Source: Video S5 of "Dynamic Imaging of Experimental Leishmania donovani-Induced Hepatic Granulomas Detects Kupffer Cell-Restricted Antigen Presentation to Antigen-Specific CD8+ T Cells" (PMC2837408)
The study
The authors infect mice with L. donovani, a parasite of liver macrophages, and use confocal and intravital 2-photon microscopy to study how CD8+ T cells behave in granulomas, the clusters of immune cells that form around infected cells.

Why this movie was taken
It compares transferred OT-I CD8+ T cells, which recognise an ovalbumin (OVA) peptide, in livers of anaesthetised reporter mice 14-21 days after infection. Left: "Wild Type" parasites, without OVA. Right: "PINK" parasites, which express OVA. Red: endogenous T cells (DsRed reporter), used to mark the granuloma border. Green: OT-I cells (CFSE dye). Blue: collagen (second harmonic signal). Dotted overlays are OT-I tracks. Extended focus views of Z stacks 20-35 µm deep, taken about every 15-30 s; the printed clock runs from 0 to about 28 min. Scale bars 49 µm (left) and 59 µm (right). Time since transfer is not given for this movie.

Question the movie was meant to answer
How do OT-I T cells move in and around granulomas, and does their movement differ between the two infections?

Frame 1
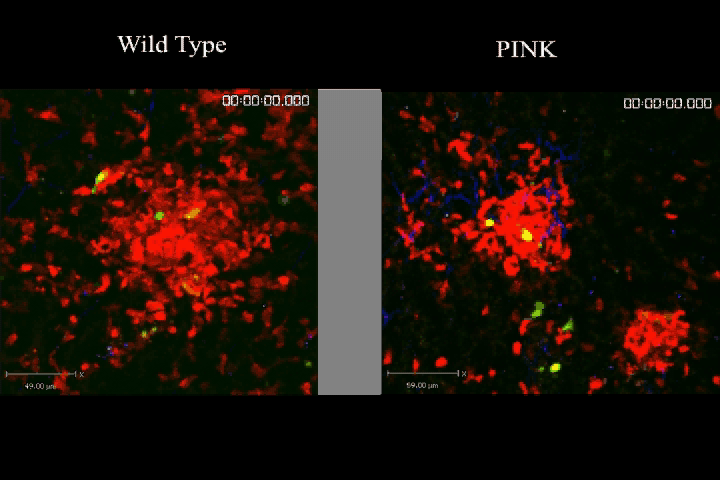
In the infected liver, T cells have gathered around macrophages harbouring *L. donovani*, forming granulomas. From other work, the core is usually built from Kupffer cells, the resident macrophages of the sinusoids; recruited T cells supply cytokines such as IFN-γ that help these macrophages kill their parasites. Neither macrophages nor parasites are labelled here, so dense DsRed+ endogenous T cells outline each granuloma, while scattered ones occupy the surrounding parenchyma, probably largely within sinusoids. Thin collagen strands run beside the main PINK granuloma.

The transferred OT-I cells test what antigen adds. Their receptor recognises OVA peptide on MHC class I, so infected cells could engage them in PINK infection, whereas wild-type parasites provide no OVA. If recognition triggers a stop signal, OT-I cells should slow or linger near presenting cells; without it, they should mostly keep crawling.

At the start, CFSE-labelled OT-I cells already overlie both main granulomas, so their presence alone does not require OVA, although the projected depth cannot prove they are inside. One elongated cell lies at the wild-type granuloma's edge, suggesting migration. Two compact cells, with a much smaller, dimmer CFSE+ spot beside one of them, overlie the larger PINK granuloma. Others lie outside it, and only faint CFSE signal overlies the smaller neighbour. Shape hints at behaviour, but only movement can reveal arrest.

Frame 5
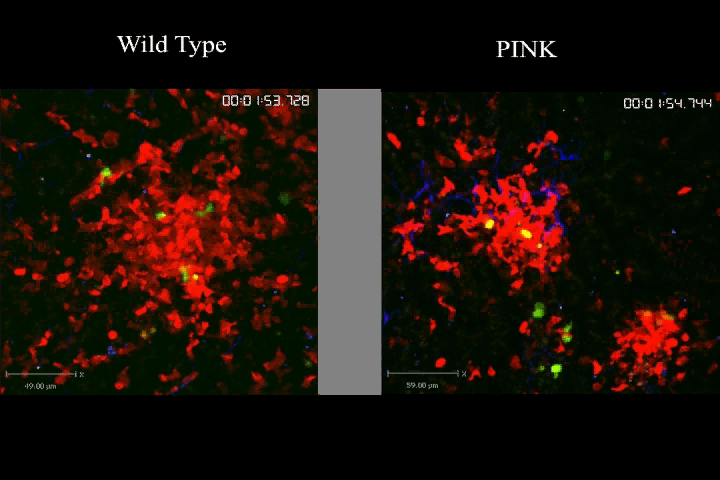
Without OVA, some OT-I cells are crawling within the wild-type granuloma's outline. One stretches out along its path and then gathers itself about 9 µm further on, while another, near the lower border, straightens from a curve and shifts a similar distance toward the centre. Such stretching and shortening fits actin-driven crawling, in which the front extends and myosin contraction pulls up the rear. A third hardly leaves its spot, and the edge cell changes shape but advances only a few micrometres, so slow OT-I cells do not require OVA.

In PINK infection, both OT-I cells over the main granuloma stay compact and essentially in place. Endogenous T cells around them still rearrange, so the tissue is not simply immobile. Receptor engagement by OVA peptide on infected macrophages could hold them, but contacts are invisible here. OT-I cells outside the granuloma also barely travel, although one changes shape. Two minutes cannot distinguish stable arrest from a pause.

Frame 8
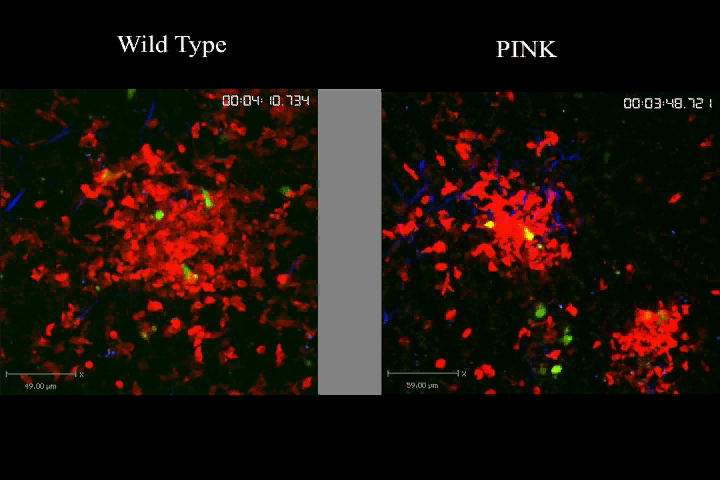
Wild-type OT-I cells are crawling in short bouts rather than steadily. The upper cell within the granuloma's outline gathers into a compact body, then stretches in a new direction toward the border, having shifted by roughly 8 µm. This fits rebuilding of the actin-rich front after a pause, perhaps because crowded neighbours leave few gaps. The lower cell, which had been moving inward, now mostly reshapes in place, and the compact cell barely moves, so pauses of this length do not require OVA. The edge cell fades among DsRed+ T cells, but newly visible collagen suggests a change in imaged depth, so its entry is unproven.

In PINK infection, both OT-I cells over the main granuloma remain anchored, although they become pointed or slightly drawn out. They can therefore remodel their cytoskeleton without leaving, as expected if they probe or hold an antigen-bearing cell. But OT-I cells outside also stay put while endogenous T cells move and reshape, so slow movement alone cannot identify recognition of OVA.

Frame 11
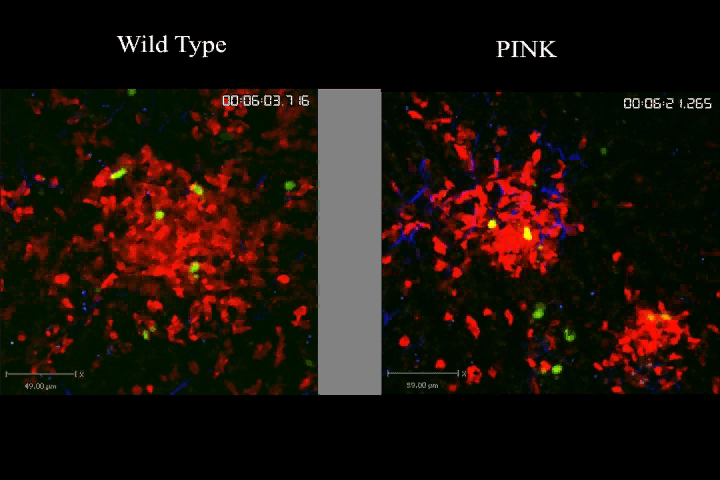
The OT-I cells over the main PINK granuloma have now stayed anchored for more than six minutes, which makes a brief pause less likely. One retracts its pointed end and rounds up, and the other remains slightly elongated, but neither shifts more than a few micrometres. Endogenous T cells around them stretch, change shape and open gaps, so crowding alone does not freeze all motility there. Sustained receptor signalling could be stabilising adhesion to OVA-presenting cells, although the OT-I cells outside also remain nearly fixed.

Without OVA, several OT-I cells keep crawling. The upper cell bends, then gathers up about 8 µm away, and the lower cell rounds and shifts about 5 µm toward the centre. The edge cell, bright and elongated again, advances several micrometres along the border; its earlier fading was therefore probably a depth change rather than entry. One compact cell still stays put, so prolonged stopping can occur without OVA, perhaps through adhesion, confinement or poor viability.

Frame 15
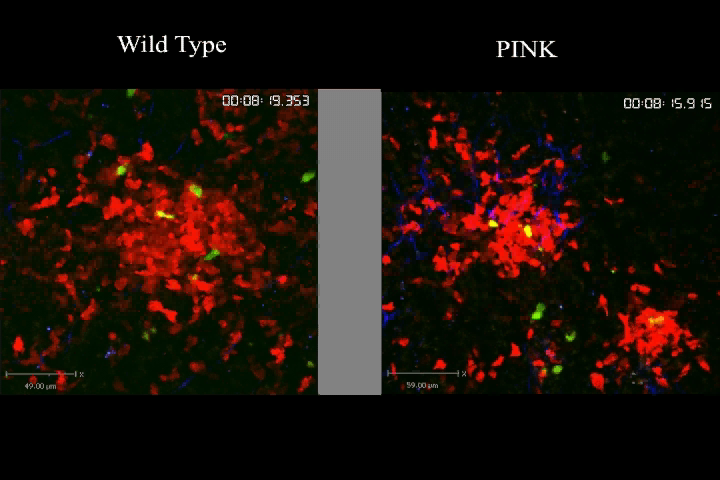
Without OVA, the wild-type OT-I cells now show that a long stop can be reversed. The compact cell that had sat still inside the granuloma's outline stays round for most of this interval, then stretches about 10 µm toward the centre while its rear holds its place. This fits renewed actin polymerisation at a leading edge and makes my earlier suggestion of poor viability unlikely. The lower cell elongates and crawls about 15 µm, roughly 6-7 µm per minute, moving away from a small CFSE+ spot that has lain fixed beside it since the start, probably debris or a fragment. A cell outside travels about as far, away from the granuloma, while the upper and edge cells only reshape. Each cell therefore seems to alternate between stopping and moving on its own schedule.

In PINK infection, both OT-I cells over the main granuloma remain anchored past eight minutes as DsRed+ neighbours rearrange. Antigen-dependent adhesion could prolong such stops, but the OT-I cells outside are equally fixed. Over the smaller granuloma, two dimmer CFSE+ cells about 11 µm apart close up until they touch, so OT-I cells there are not all held.

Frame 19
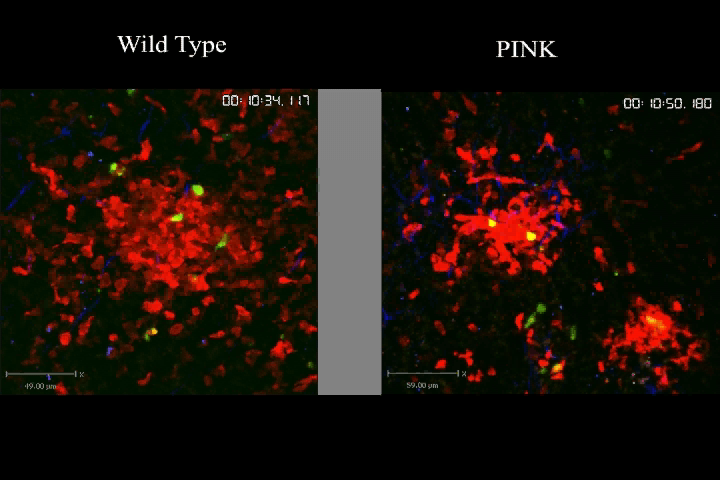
Without OVA, the OT-I cells again crawl in separate bouts. The cell that restarted last time finishes its step: its rear catches up, its body shortens about 9 µm closer to the centre, and it then stalls, as expected when myosin contraction pulls up the rear. The lower cell pauses, then continues about 10 µm in the same direction, so its polarity seems to survive the stop, while the upper cell rounds up in place. The outside cell reaches the edge of view and disappears, probably by crawling out.

In PINK infection, one OT-I cell over the main granuloma stays fixed. Its partner slides only about 4 µm as it rounds up, so it is tethered rather than frozen, which would fit sliding on an antigen-bearing cell. DsRed+ neighbours form a long strand above the granuloma, probably several cells lined up. Outside, what looked like one elongated OT-I cell proves to be two: one stays put, while the other stretches and slides until their centres lie about 14 µm apart. Cells outside the PINK granuloma can therefore move, though slowly, while those over the main granuloma hold, a first hint that retention is local.

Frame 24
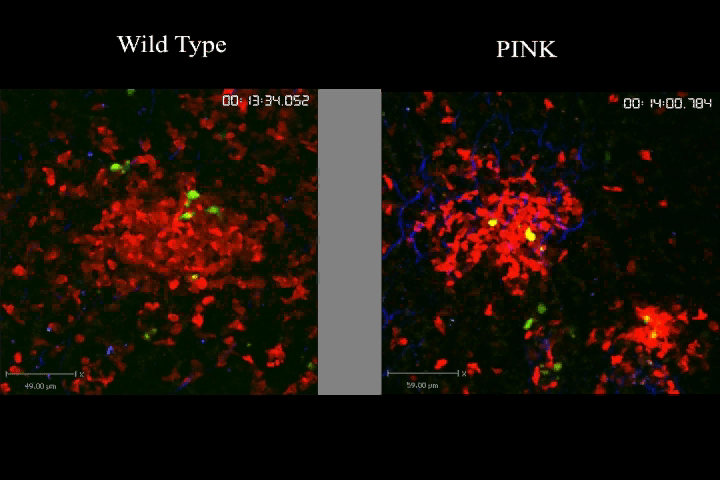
Without OVA, three OT-I cells converge in the outer part of the wild-type granuloma. The lower cell stretches and crawls about 22 µm toward the other two, at roughly 10-12 µm per minute in its fastest stretch, before it shortens and slows. The stalled cell resumes with a step of about 7 µm toward the upper cell, which extends and shifts about as far toward it. They end roughly 14-19 µm apart. Chemokine or a shared path could draw them together, but so could chance, and OVA is not needed.

In PINK infection, both OT-I cells over the main granuloma stay anchored to 14 minutes, one only lengthening slightly, while the DsRed+ strand breaks up and nearby T cells look more separated. Clearer collagen suggests some of that is altered depth. Such persistence strengthens the case for stable adhesion, though outside cells hardly move in these minutes either. Over the smaller granuloma, the two touching CFSE+ cells part: one keeps its place and the other moves deeper over the cluster, leaving them about 14 µm apart. OVA-expressing infection therefore does not fix every OT-I cell within a granuloma's outline.

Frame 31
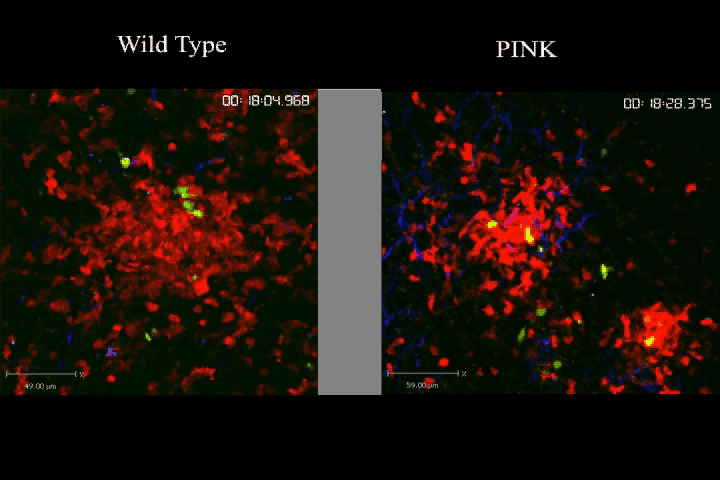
Without OVA, the three converging wild-type OT-I cells have closed ranks. Over about four and a half minutes they reshape, and the cell that had come from the lower border climbs past the other two to lead a short chain with centres only 9-10 µm apart, near enough to touch. They may share a gap or track an attractant made nearby, but antigen cannot explain this cluster, and projected depth could exaggerate the contact. Another CFSE+ cell appears beside the edge cell and leaves the view within about three minutes, averaging over 30 µm per minute. That is fast for crawling, so blood flow may carry it along a sinusoid, if it is one cell throughout.

In PINK infection, both OT-I cells over the main granuloma stay anchored past 18 minutes; one rounds up, then elongates. Outside, a newly visible cell stretches and moves about 13 µm, and another slides about 11 µm away from its neighbour. Retention over the main granuloma thus looks local, as antigen-driven adhesion predicts, although a CFSE+ cell over the smaller granuloma keeps creeping, about 7 µm here.

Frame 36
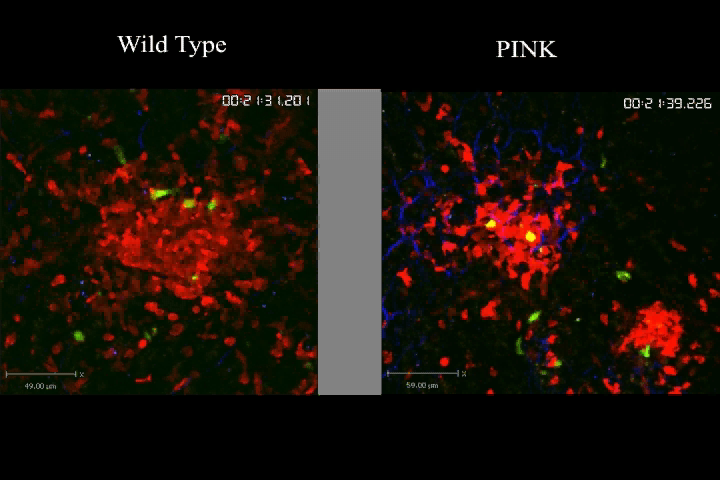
Without OVA, contact between the wild-type OT-I cells proves temporary. The leading cell of the chain, the one that began at the lower border, stretches along the outer granuloma and crawls about 17 µm one way; the last stretches and goes about 12 µm the other way, and the middle cell barely moves, leaving gaps of roughly 16-22 µm. Leaving in opposite directions argues against lasting adhesion between them or a single attractant steering all three; each probably repolarises independently, as expected of cells scanning without recognised antigen. Outside the granuloma, a new CFSE+ cell comes into view after 19 minutes and rounds up without travelling.

In PINK infection, both OT-I cells over the main granuloma remain anchored past 21 minutes, and one contracts from an elongated to a rounder shape without leaving. Meanwhile an outside OT-I cell stretches and crawls about 15 µm, near 5 µm per minute, so PINK liver still permits movement. That contrast supports local, perhaps OVA-dependent, retention. But the lower CFSE+ cell over the smaller granuloma shifts about 9 µm to its far border, mostly late, so retention is not uniform; infected cells there may present less OVA.

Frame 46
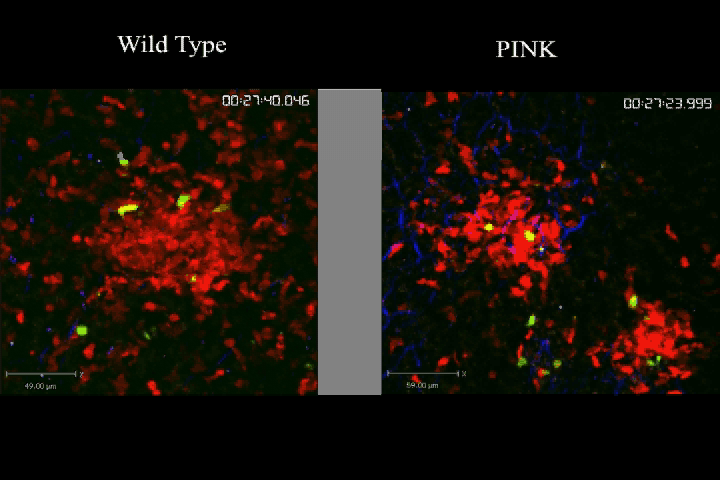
In PINK infection, both OT-I cells over the main granuloma have held their positions for the whole 27 minutes, rounding and elongating within a few micrometres. An outside OT-I cell, by contrast, crawls about 20 µm in 2.5 minutes, pauses, turns and travels another 13 µm to the smaller granuloma's edge, where it meets DsRed+ cells. Local chemokine could guide it there, though entry and antigen contact are not shown. The smaller granuloma's lower CFSE+ cell shifts about 10 µm along the far border; having crossed most of the cluster, some 35 µm since it left its neighbour, it shows that an OT-I cell can traverse a PINK granuloma's outline.

Without OVA, the chain keeps dispersing. One cell crawls about 26 µm along the wild-type granuloma's border, in bursts separated by pauses; the middle cell barely moves, and the third fades, probably by changing depth. The cell outside stays within about 4 µm.

Together, this fits OVA recognition prolonging OT-I adhesion in the main granuloma, but it rests on two anchored cells. Wild-type OT-I cells also make long stops, and one cell over the smaller PINK granuloma does not stay held.

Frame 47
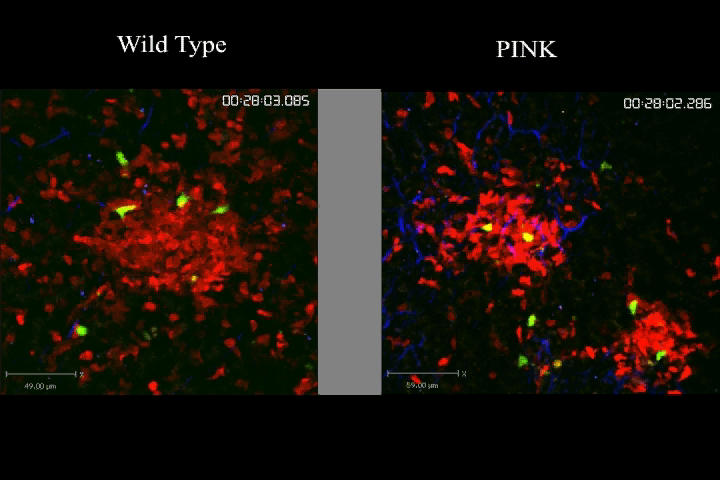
In these last 20-40 seconds no OT-I cell makes a clear crawling step, so the closing frames mainly test earlier readings. Without OVA, the faint cell at the wild-type granuloma's border brightens again in almost the same place while different collagen fibres appear, which supports a depth change rather than departure or death. The cell that had been crawling along the border broadens from a rod into a wedge without advancing, probably rearranging its actin between steps.

In PINK infection, both OT-I cells over the main granuloma remain anchored to 28 minutes; one draws out a short point, so it is still active while held. The newcomer stays at the smaller granuloma's edge and tapers slightly, but half a minute cannot separate recognition of OVA from an ordinary pause. Inside that cluster, the other CFSE+ cell appears brighter and about 5 µm away, a small shift that altered depth could partly explain.

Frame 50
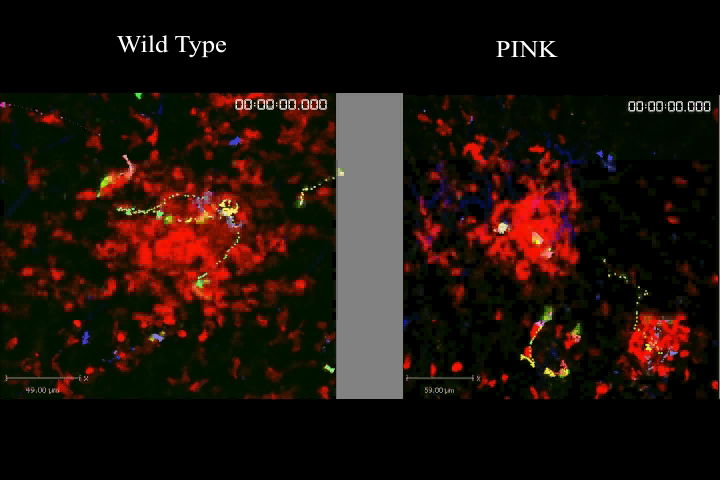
The recording restarts from zero with OT-I tracks drawn over it, so the cells do nothing new here, but their full paths show how far each one searched. Without OVA, the lower cell's path curves about 60 µm from one side of the wild-type granuloma to the upper cluster. The long path beyond, along the outer granuloma, is probably the same cell's, since it was the one that led the chain away, making a search of roughly 130-150 µm. Other tracks knot within about 15 µm, so these cells mix exploration with local lingering.

In PINK infection, the tracks over the main granuloma are tight knots, one of them from the small dim CFSE+ spot, which may not be a whole cell. One cell outside takes a bent path of about 85 µm to the smaller granuloma, and other outside cells trace tens of micrometres, so my early impression that outside cells were fixed came from sampling their pauses. Tracks run right across the smaller granuloma, so some OT-I cells travel within its outline. Together this fits local OVA-dependent retention, but not in every cell: from other work, only a minority of antigen-specific T cells in granulomas make long contacts, probably because presented antigen is limiting (PMC4779128). Contacts remain unseen here.

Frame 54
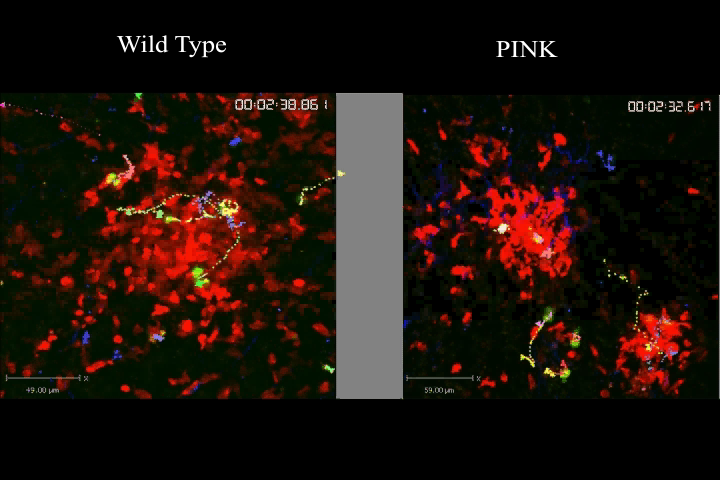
This replay repeats the opening minutes, now with each cell seen against its finished path. The lower wild-type OT-I cell stands at the start of its long track and crawls roughly 10 µm inward in about 2.5 minutes, so a long search starts as a short step. The edge cell retracts its trailing extension, puts it out again, then rounds up a few micrometres along its path. The compact cell rounds up, then tapers toward the path it will later follow. This may be early polarisation, well before its real departure near eight minutes, but the drawn track makes its outline uncertain.

In PINK infection, the OT-I cells over the main granuloma stay on their track knots while DsRed+ neighbours reshape, as before. No CFSE+ cell is yet evident on the long path to the smaller granuloma, so that journey belongs to a cell appearing later, probably from another depth or outside the imaged volume.

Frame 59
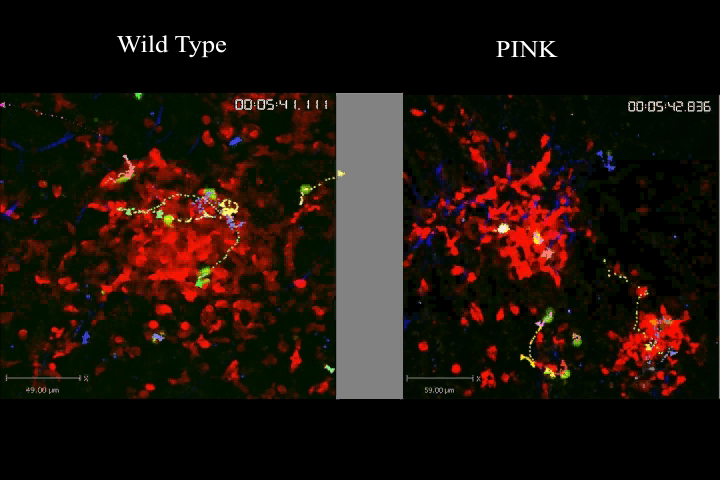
The replay shows how wild-type OT-I cells choose a direction without OVA. The lower cell barely advances, but its protruding side first points away from its later path and by the end leans along it. This fits the actin-rich front being rebuilt on a new side during a pause. The upper cell stretches toward the granuloma's border and then gathers up there, over 10 µm from where it began, although its drawn track hides part of its body. The edge cell fades, then reappears elongated along its path about 8 µm on. The compact cell stays round and in place, so the tapering I read as early polarisation was at most a brief probe.

In PINK infection, both OT-I cells over the main granuloma keep to their knots while DsRed+ neighbours become more stretched and branched, so retention there is selective. A DsRed+ cell appears on the future long path before any CFSE+ traveller. That route may be a shared passage, perhaps a sinusoid, but overlap in depth could also explain it.

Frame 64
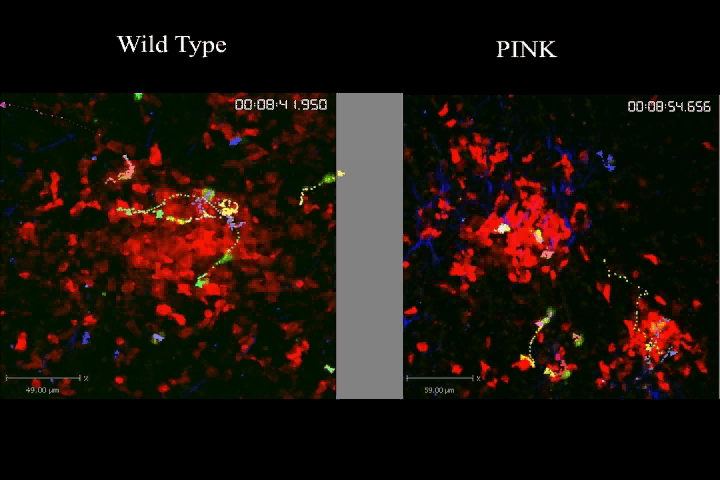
Two movements in the wild-type liver now match their tracks closely, showing how a path is built from separate bursts. The lower OT-I cell reshapes with little displacement, then stretches and crawls, reaching about 20 µm along its curved route. The outside cell barely advances until the last minute, then elongates and covers roughly 12 µm away from the granuloma. The compact cell stretches along its path only at the end. These staggered starts suggest that each cell switches on front protrusion and rear contraction by itself, rather than obeying a tissue-wide signal, and none needs OVA.

In PINK infection, both OT-I cells over the main granuloma keep to their knots. Many stretched DsRed+ neighbours become shorter and clumped, although changing collagen suggests some shift in depth, so the OT-I cells hold position amid rearrangement. The DsRed+ cell seen on the future long path is gone and I cannot follow it along that route, so my shared-passage idea gains no support.

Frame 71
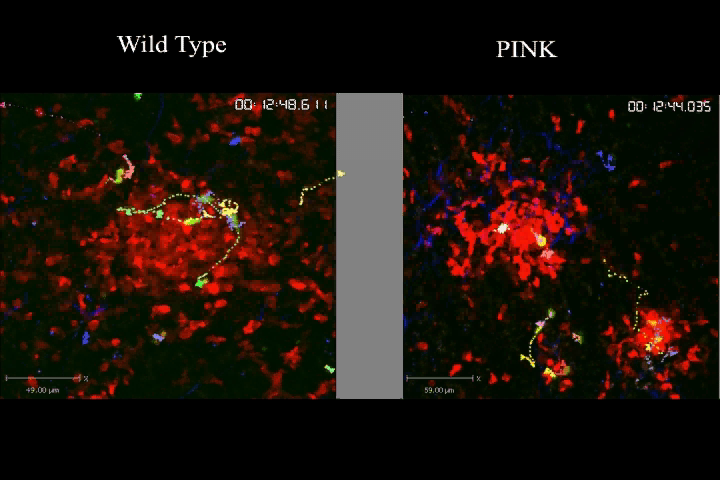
Without OVA, the lower wild-type OT-I cell carries out its main search step. It creeps along the curved path at first, then crawls faster after about 11 minutes, at up to 12 µm per minute, and ends nearly 30 µm from where it began, within about 20 µm of the upper cell. Holding the same general direction through a slower phase suggests that its front-rear polarity persists. The compact cell shifts about 9 µm on a different heading, so the two converge rather than move in parallel; the outside cell leaves the view, and the edge cell becomes compact after only a small shift.

In PINK infection, the two OT-I cells over the main granuloma stay on their knots, one shifting no more than a few micrometres, while DsRed+ neighbours pack together and then separate into strands. This again fits selective retention, with altered depth probably contributing.

DsRed+ cells now occupy the start of the future long path, and one appears to move about 10 µm along it before fading. My last note dismissed a shared passage too readily, although these may be different cells overlapping in depth.

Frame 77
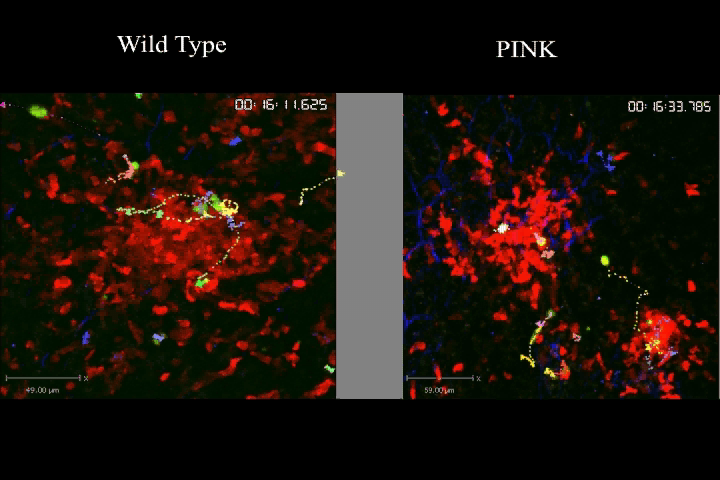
In PINK infection, the OT-I cell that will make the long journey now comes into view as a compact oval at the start of its track, outside the main granuloma, between about 15 and 16 minutes. No approach is visible and the collagen pattern changes around then, so it probably came from another depth; its origin is unknown. It hardly moves yet. The two OT-I cells over the granuloma keep to their knots.

Without OVA, the newcomer beyond the edge cell first shifts fast, then slows. The first pass caught a bright CFSE+ cell near the edge cell at 14:19; 22 seconds later the newcomer lies about 36 µm away, with a dimmer spot behind it on the same path. If this is one cell, that is near 100 µm per minute, as expected of carriage by blood. It then covers about 27 µm in 1.5 minutes, first near 20-25 µm per minute and then almost stalling, as if catching on a sinusoid wall. Meanwhile the edge cell advances about 10 µm along its track, and the converging OT-I cells bunch closer at the upper cluster. They thus assemble without OVA, perhaps along shared gaps or by chance.

